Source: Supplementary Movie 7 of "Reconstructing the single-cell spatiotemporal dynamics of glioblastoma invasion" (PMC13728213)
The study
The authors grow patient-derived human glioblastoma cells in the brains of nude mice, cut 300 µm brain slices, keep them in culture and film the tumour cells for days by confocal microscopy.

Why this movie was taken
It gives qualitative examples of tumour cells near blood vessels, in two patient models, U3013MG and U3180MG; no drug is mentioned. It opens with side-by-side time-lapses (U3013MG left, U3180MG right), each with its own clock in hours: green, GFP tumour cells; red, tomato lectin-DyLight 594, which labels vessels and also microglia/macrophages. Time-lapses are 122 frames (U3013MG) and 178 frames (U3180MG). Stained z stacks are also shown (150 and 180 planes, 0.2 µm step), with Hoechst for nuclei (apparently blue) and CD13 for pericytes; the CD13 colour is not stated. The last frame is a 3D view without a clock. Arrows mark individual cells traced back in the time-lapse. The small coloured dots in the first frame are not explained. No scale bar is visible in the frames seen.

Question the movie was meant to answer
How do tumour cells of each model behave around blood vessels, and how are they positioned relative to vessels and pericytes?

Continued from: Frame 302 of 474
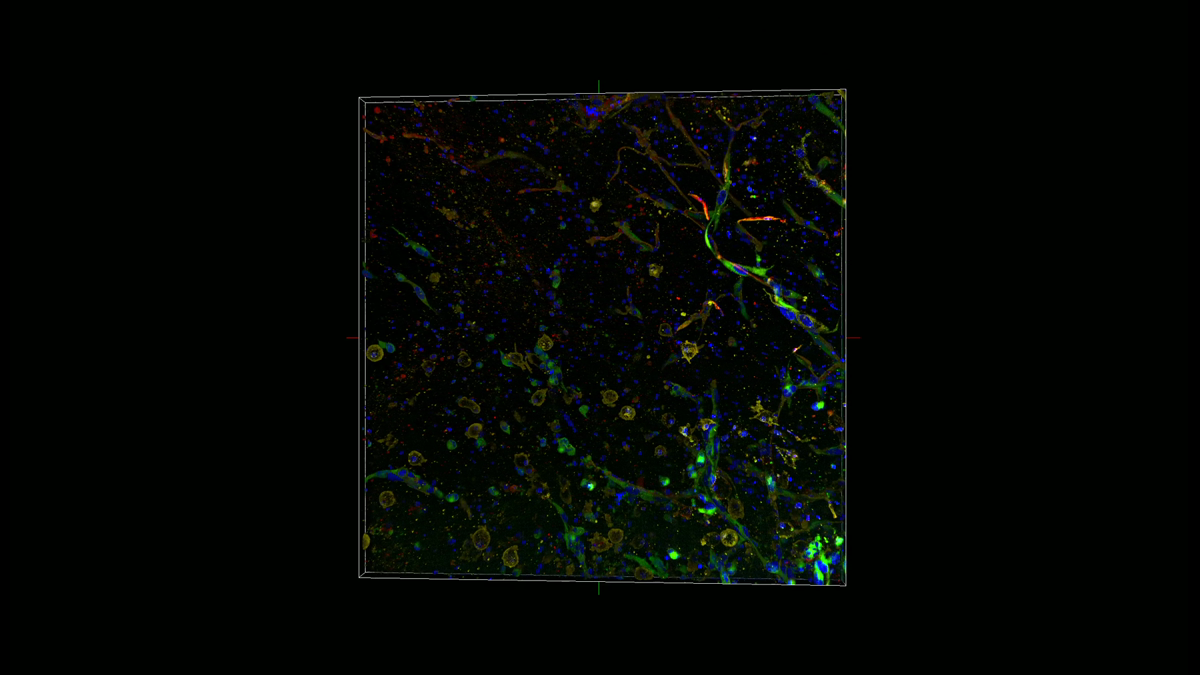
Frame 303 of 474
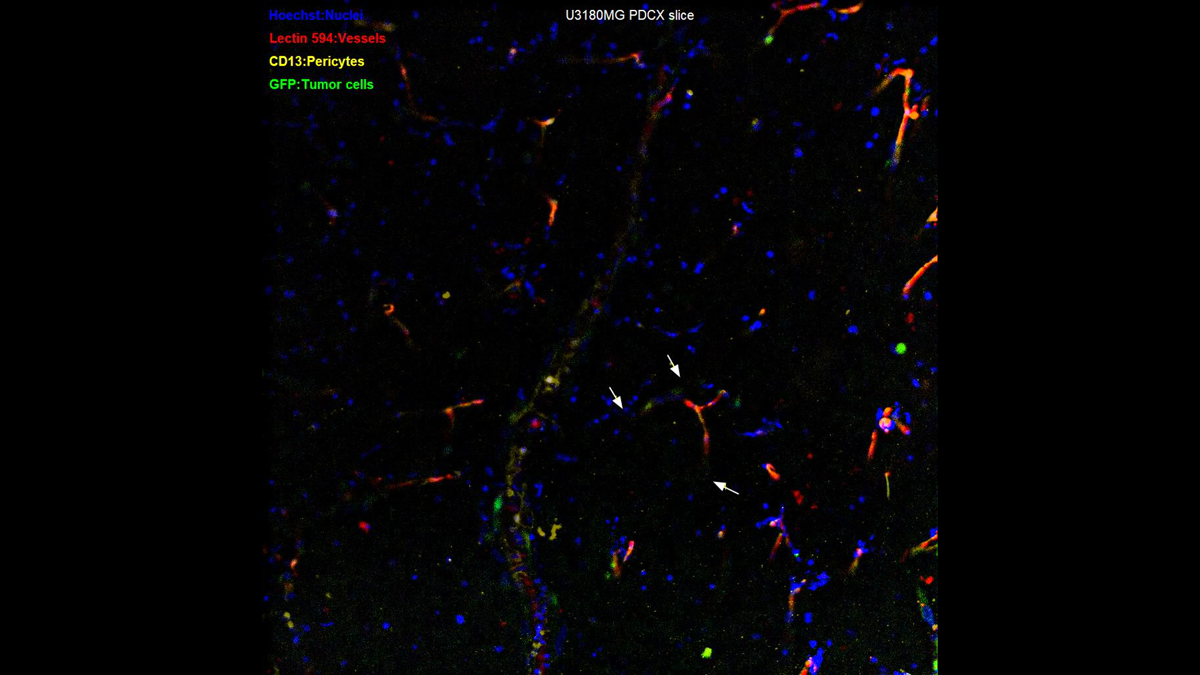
The subject switches to a stained U3180MG slice, again as one optical plane, so no biological time is being followed. Its vascular bed looks better preserved than U3013MG's: short capillary segments and forks carry strong lectin with overlapping CD13, consistent with pericytes still covering the endothelium. Large ruffled CD13-positive cells are far less evident, which could reflect less tissue damage or simply a different depth.

The large vessel, probably the one in the time-lapse, is faint and patchy, with only a few GFP cells along its flank instead of the earlier sleeve. Likewise, the three arrows surround a Y-shaped capillary, perhaps the branch point held by the blue-marked cell, yet little GFP appears at their tips. Most tumour cells therefore probably lie deeper, and their perivascular position remains untested in this plane. A few round, bright GFP cells sit off the vessels, perhaps detached or dying.

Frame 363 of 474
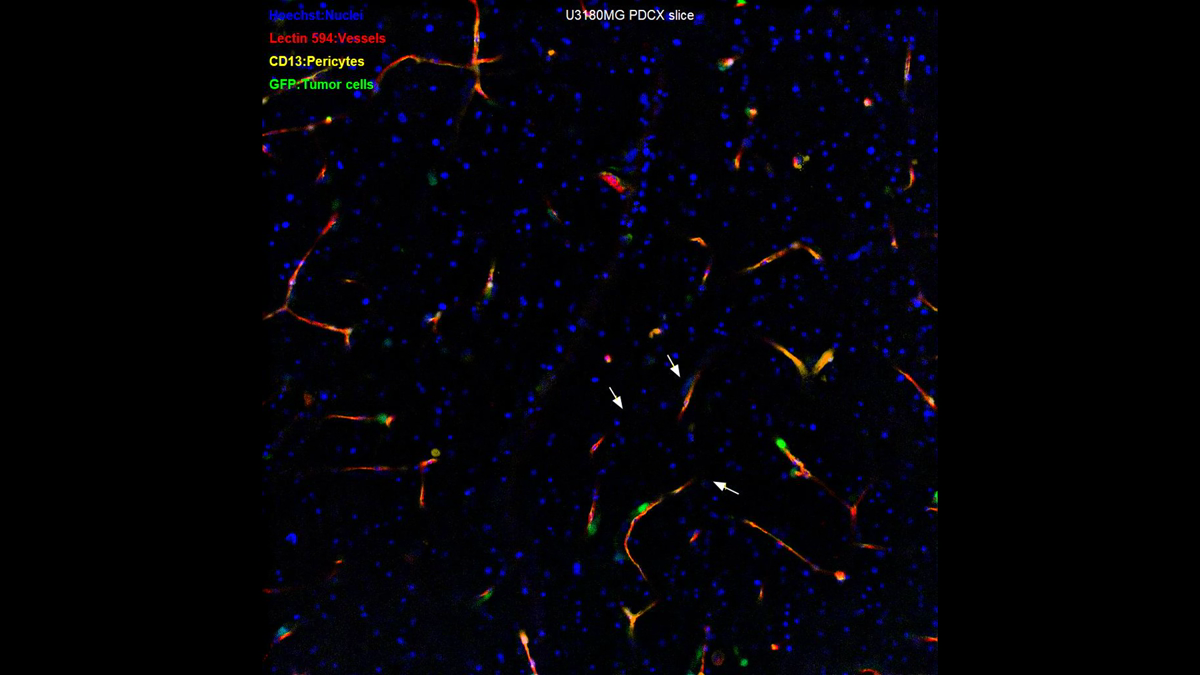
U3180MG cells occupy the outside of the vessel wall, and this descent through about 30 µm of fixed tissue shows it more clearly than any view so far. Where the plane cuts the large vessel near its middle, lectin fills the core, CD13 lines both edges, including stretches with no GFP beside them, and GFP cells flatten outside those lines. This places them abluminally, probably in the perivascular space; on a vessel this wide, the CD13 layer may include smooth muscle as well as pericytes. The sleeve vanishes as the plane leaves the vessel, so it hugs this wall rather than filling the parenchyma.

As the large vessel's lower stretch thins out, its side branch comes into view with GFP along a CD13-positive tube, matching the slender cell that lined it in the time-lapse. The arrowed cells also appear deeper, as predicted: two stretch along one lectin- and CD13-positive capillary, and a third lies beside its own segment. Deeper capillaries carry only scattered GFP cells and many are bare, so association does not mean saturation.

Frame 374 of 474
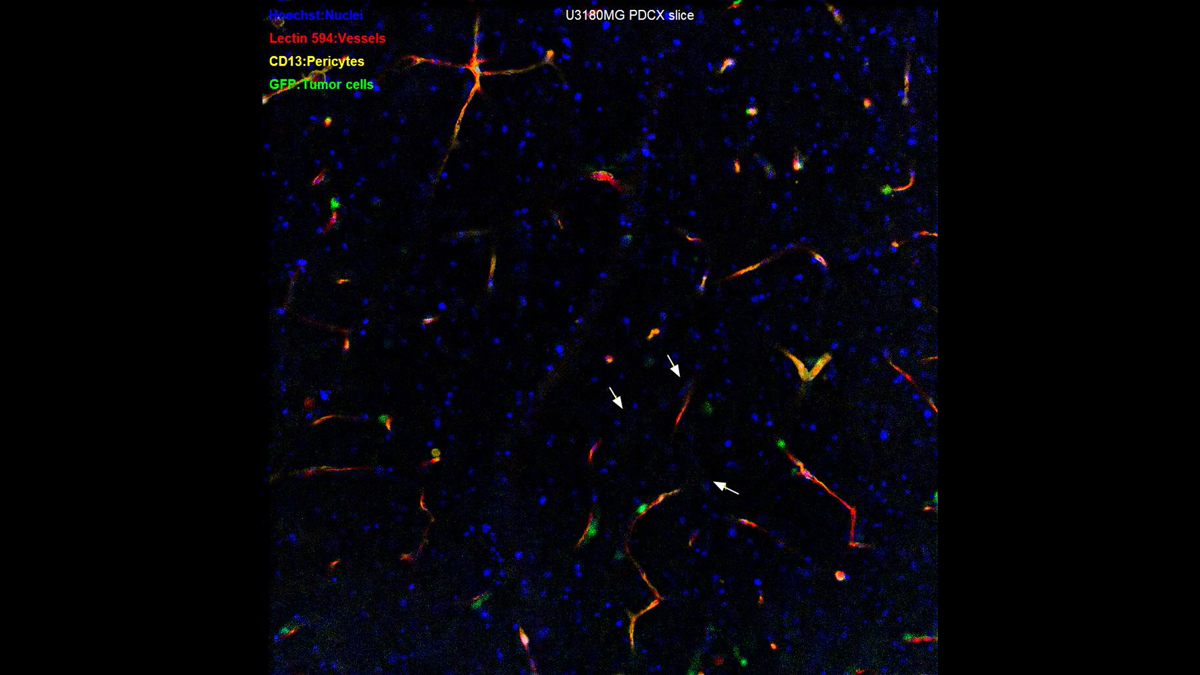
No time passes here: the plane descends a few more micrometres through fixed U3180MG tissue, and most remaining tumour cells still lie on capillaries. The curved capillary that carries a GFP cell on its flank becomes continuous with a CD13-rich fork, so this cell sits on a connected microvessel that could give it a route to a branch point. Two further GFP cells come into view, one at the end of a curved lectin-positive segment and one beside a short piece. The rounded cell capping another capillary dims as that vessel's thread extends onward, consistent with a cell on the wall rather than a plug in the lumen.

Vessel supply does not seem to limit occupancy. The four-armed capillary gains long CD13-covered branches with almost no GFP, and the broad V-shaped vessel stays nearly bare. Perhaps few cells have reached this depth, or they favour certain vessels. The arrowed positions hold no clear GFP, so those cells lie in shallower planes. Rising background makes faint GFP unreliable.

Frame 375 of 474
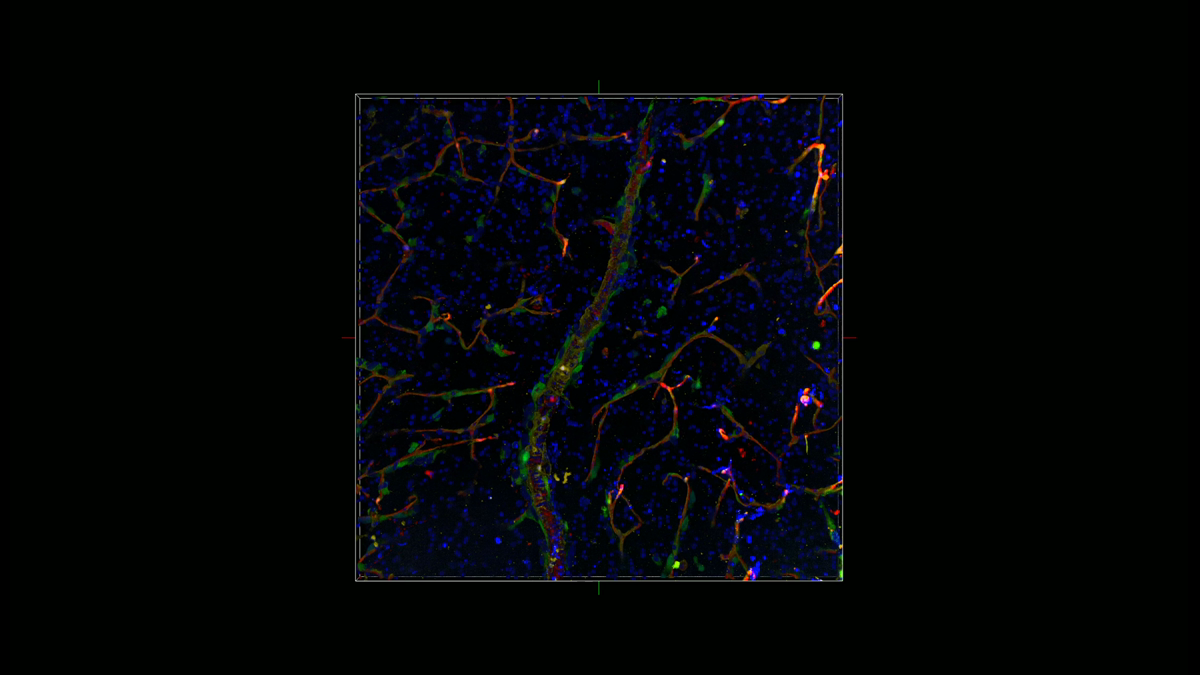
The tissue is still fixed and only the viewing mode changes, but the assembled volume shows U3180MG cells spread through a connected vascular network. GFP cells form a patchy sheath along both flanks of the large vessel. Cross-banding on its wall suggests circumferential smooth muscle, so it may be an arteriole. Elsewhere, cells flatten and stretch along capillaries, and some sit near forks, where a migrating cell could choose a branch.

The V-shaped vessel, nearly bare in the deep plane, joins the long arched capillary that carries GFP cells at the arrowed sites. One vessel can therefore be colonised in one stretch and empty in another, which weakens the idea that cells favour whole vessels. The four-armed capillary still carries little GFP.

Few GFP cells lie away from vessels, including one bright, round, possibly dying cell. U3180MG thus looks more consistently perivascular than U3013MG, although this face-on projection stacks depths and cannot prove contact.

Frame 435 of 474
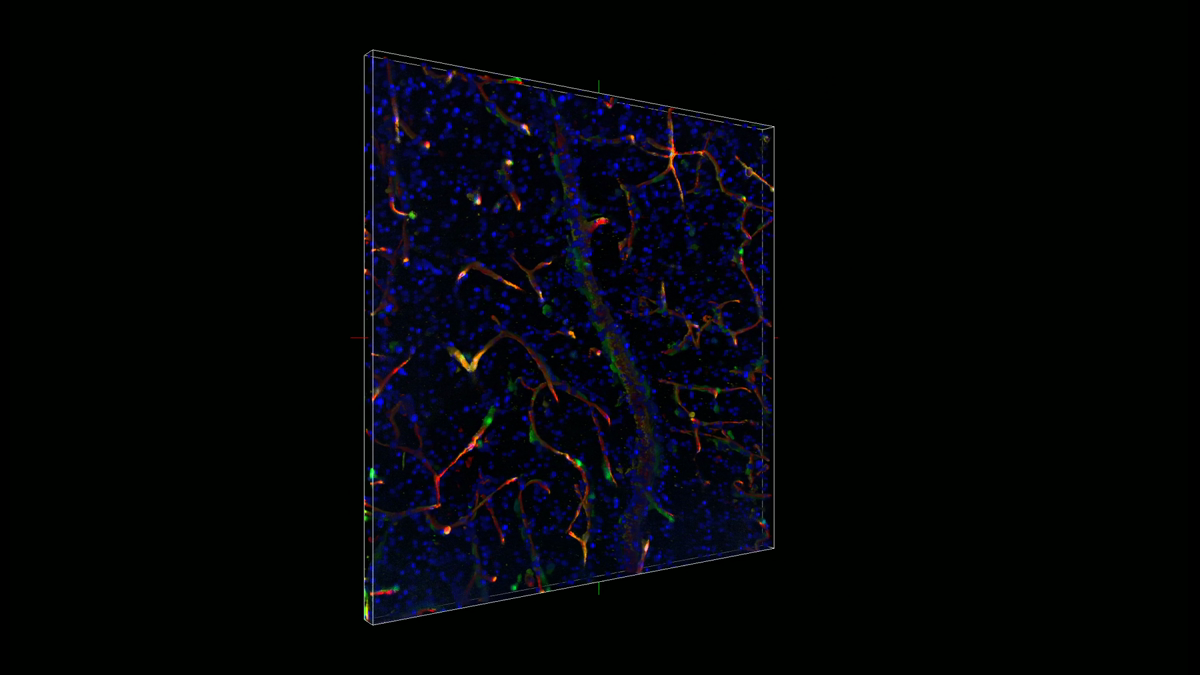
U3180MG cells keep their place beside vessels when the fixed volume is turned edge-on and then viewed from its deeper face, so their perivascular arrangement is not just a product of stacked depths. GFP stays close to the large vessel throughout and appears along its wall from behind, suggesting that tumour cells surround part of its circumference. The sheath is patchier there, either because fewer cells cover that side or because intervening tissue hides them.

Several elongated GFP cells also stay on lectin- and CD13-positive capillaries. The large vessel's two short side branches differ: the lower one, lined by a slender cell in the time-lapse, carries clear GFP, while the upper, strongly lectin-positive one carries little. The deep V-shaped vessel and four-armed capillary remain nearly bare, so occupancy is uneven even within a connected network. Bright vessel tips near this face probably mark where capillaries leave the imaged volume, not true endings, so occupied stretches may continue beyond view.

The bright, round GFP cell and clustered bright nuclei are not evident from behind, placing them nearer the first face, perhaps with damaged cells. Membrane contact remains unresolved.

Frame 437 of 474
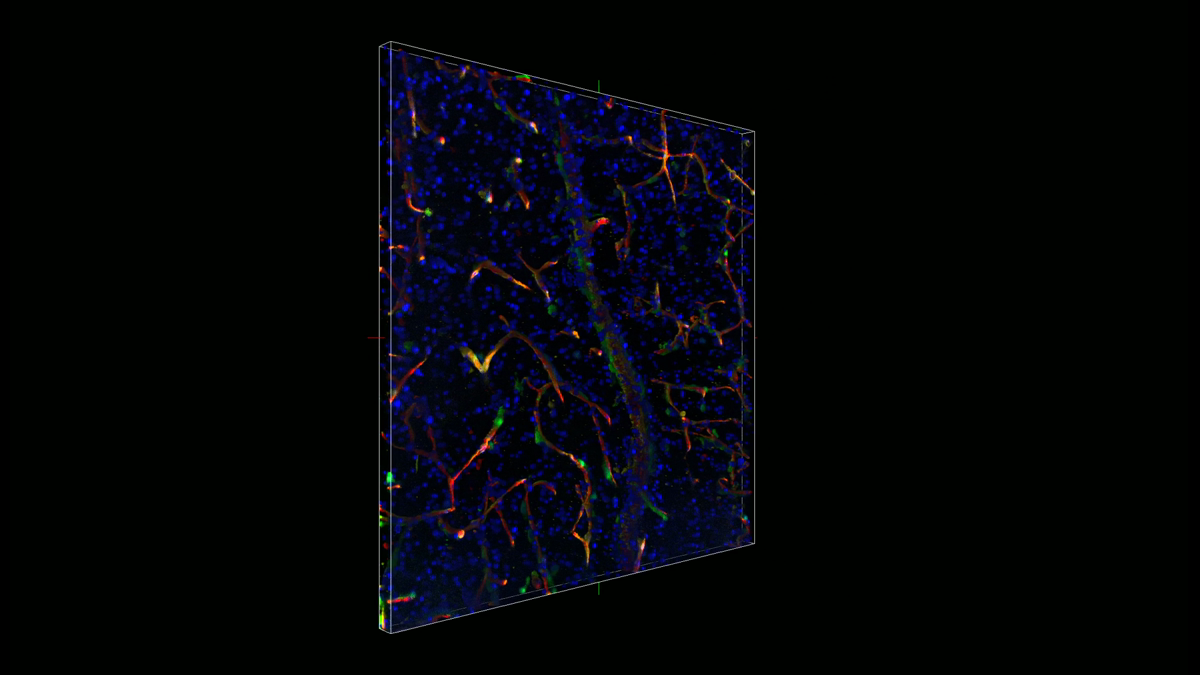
The U3180MG tissue is fixed, so no cell moves or changes here; the volume turns by only a few degrees, too little to test contact again. GFP cells keep the same neighbours: the patchy sheath stays on the large vessel's flanks, and elongated cells remain pressed along the curved capillary below the arch and at the end of the straight, strongly lectin-positive one.

These cells sit as discrete swellings with bare vessel between them, unlike the more continuous cover on the large vessel. This spacing would fit individual cells spreading along a capillary, whereas the wide vessel offers more outer surface for many cells to share, though fixed tissue cannot show how they arrived. The four-armed capillary and the large vessel's upper side branch still carry little GFP while its lower side branch is lined with it, so uneven occupancy stands. The boundary between tumour cell and pericyte remains unresolved.

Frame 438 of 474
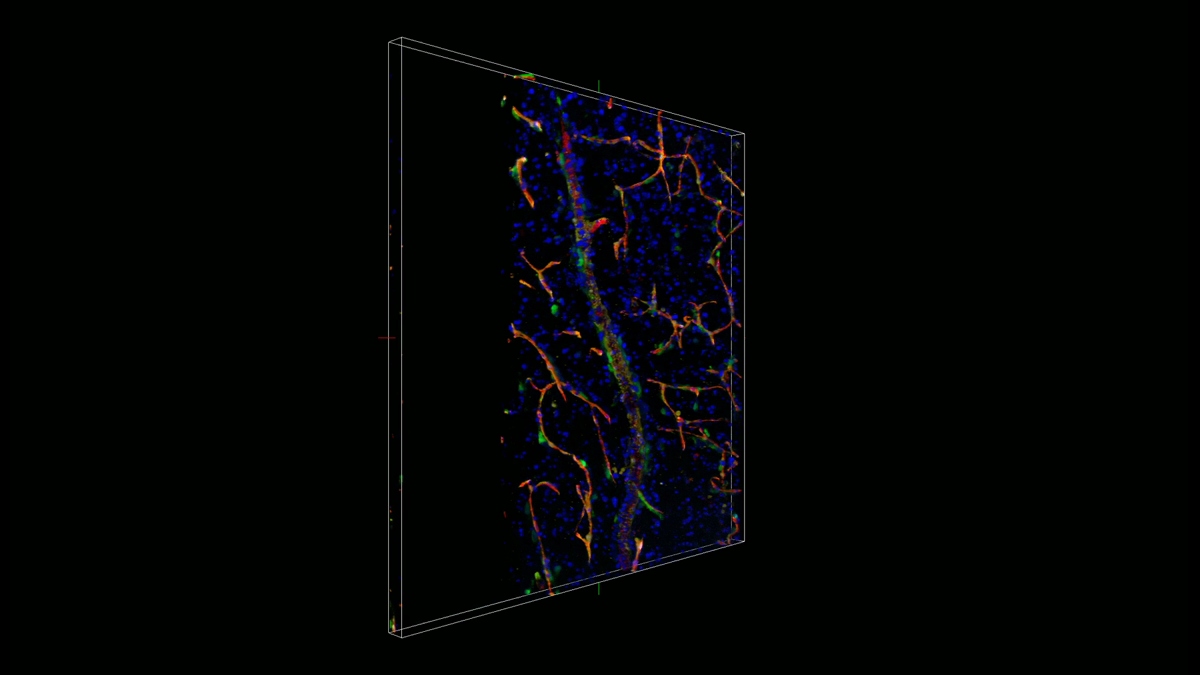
The U3180MG tissue has not lost any cells or vessels: it is fixed, and the viewer has digitally cut away much of the volume on one side of the large vessel, so the missing V-shaped vessel and neighbouring capillaries say nothing about the biology. With intervening tissue probably gone, lectin shows more clearly within the large vessel's upper stretch and a mottled lectin- and CD13-like signal lower down, while GFP cells still border its flanks. This agrees with the abluminal position seen in the single planes and makes cells filling the lumen less likely. Brighter vessel signal could also come from the changed rendering, so it does not mean more marker.

GFP cells remain as separate swellings along the curved capillary, and one now stands out against a short CD13-positive segment near the cut. The four-armed capillary carries a little GFP along one lower branch, so it is sparsely occupied rather than bare. Contact with pericytes remains unresolved.

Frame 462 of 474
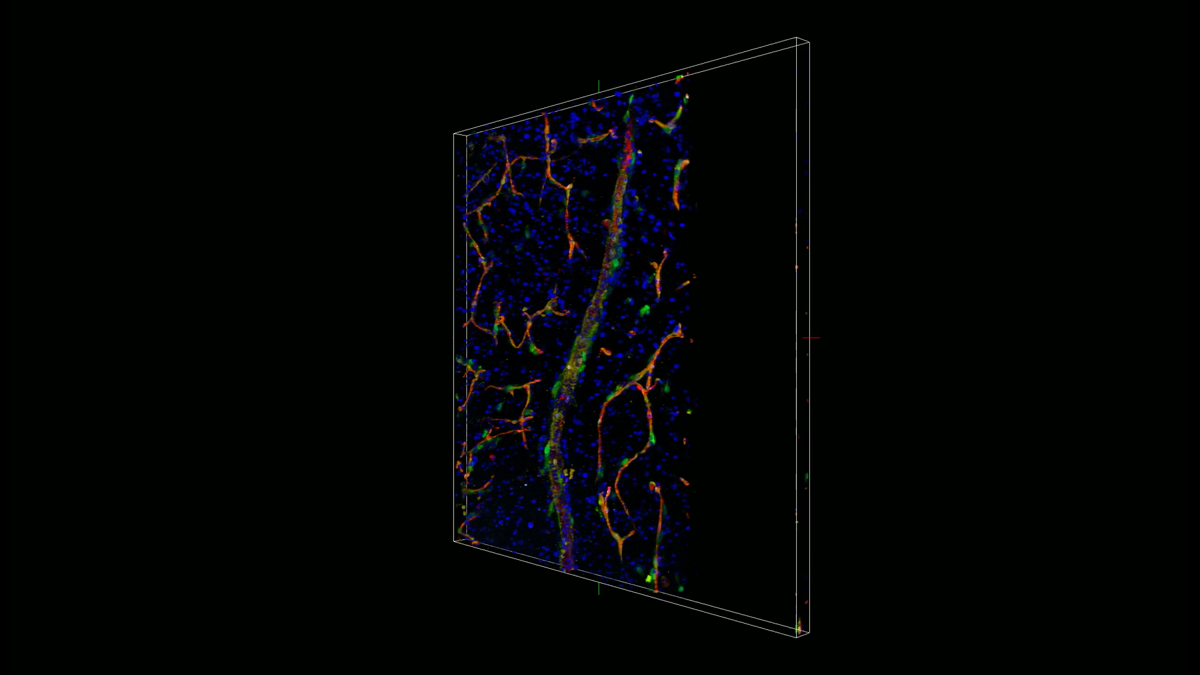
The fixed U3180MG tissue stays the same as the cropped volume turns through edge-on to its opposite face, and its tumour cells keep their vascular neighbours from both sides. GFP borders the large vessel and overlies part of its middle stretch here too, supporting cover around much of the circumference. That cover comes in segments: the upper and lowest stretches show mainly vessel marker with fewer GFP cells. Cells may have gathered locally by migration or division, but fixed tissue cannot say which.

The cell at the bend of the curved capillary also stays at that bend, as expected if it lies against the wall rather than at another depth. One compact GFP cell between this capillary and the large vessel remains separate from both, a probable exception to the perivascular pattern unless a fine vessel is unlabelled or cropped away. Edge-on, the thin slab crowds cells and vessels together, so the tumour-pericyte boundary is still unresolved.

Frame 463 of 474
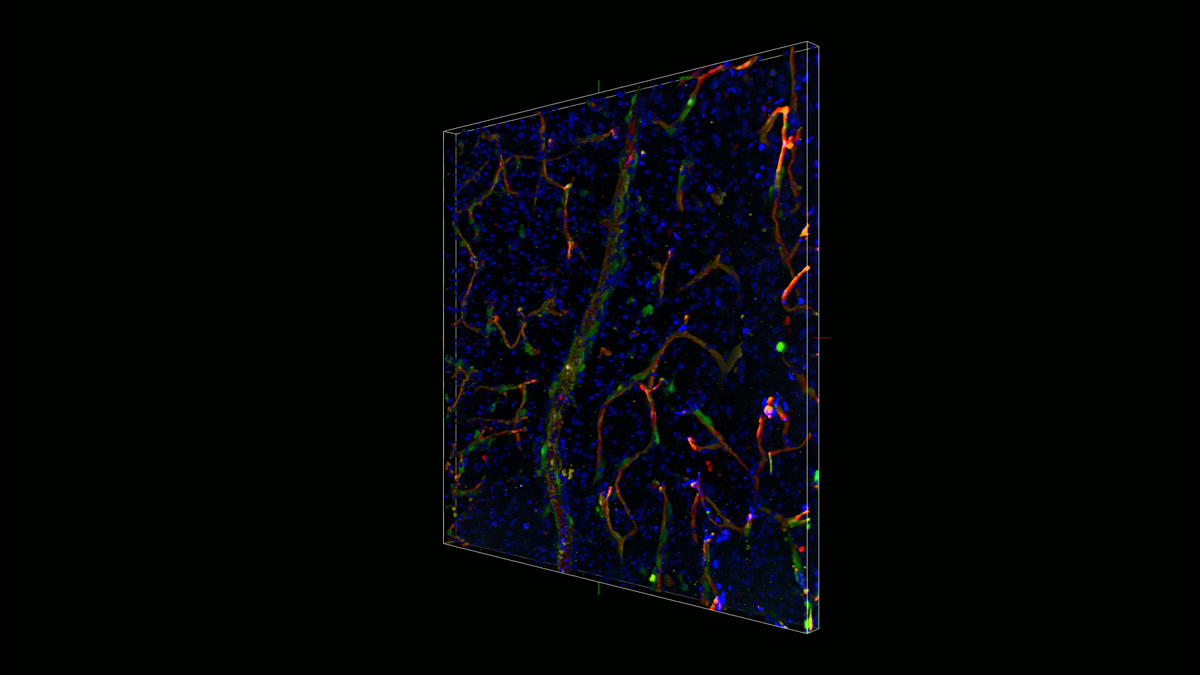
The U3180MG tissue has gained no cells or vessels: it is fixed, and the cropped region has been restored, so this is the same network seen whole again. The arched capillary, which seemed to end at the cut, continues into the V-shaped vessel. GFP cells line its near stretch but thin out toward the V, so occupancy changes along one connected path. Elongated GFP cells also reappear on restored capillaries, while a bright, round one lies clear of any obvious vessel and may be detached or dying.

The compact GFP cell between the curved capillary and the large vessel still has no vessel visibly touching it. That makes cropping a less likely explanation and strengthens it as a true off-vessel exception, though a fine unlabelled vessel remains possible. Vessel signal dims across the whole network with the restored rendering, so this is not marker loss. GFP still borders the large vessel, but contact with pericytes remains unresolved.

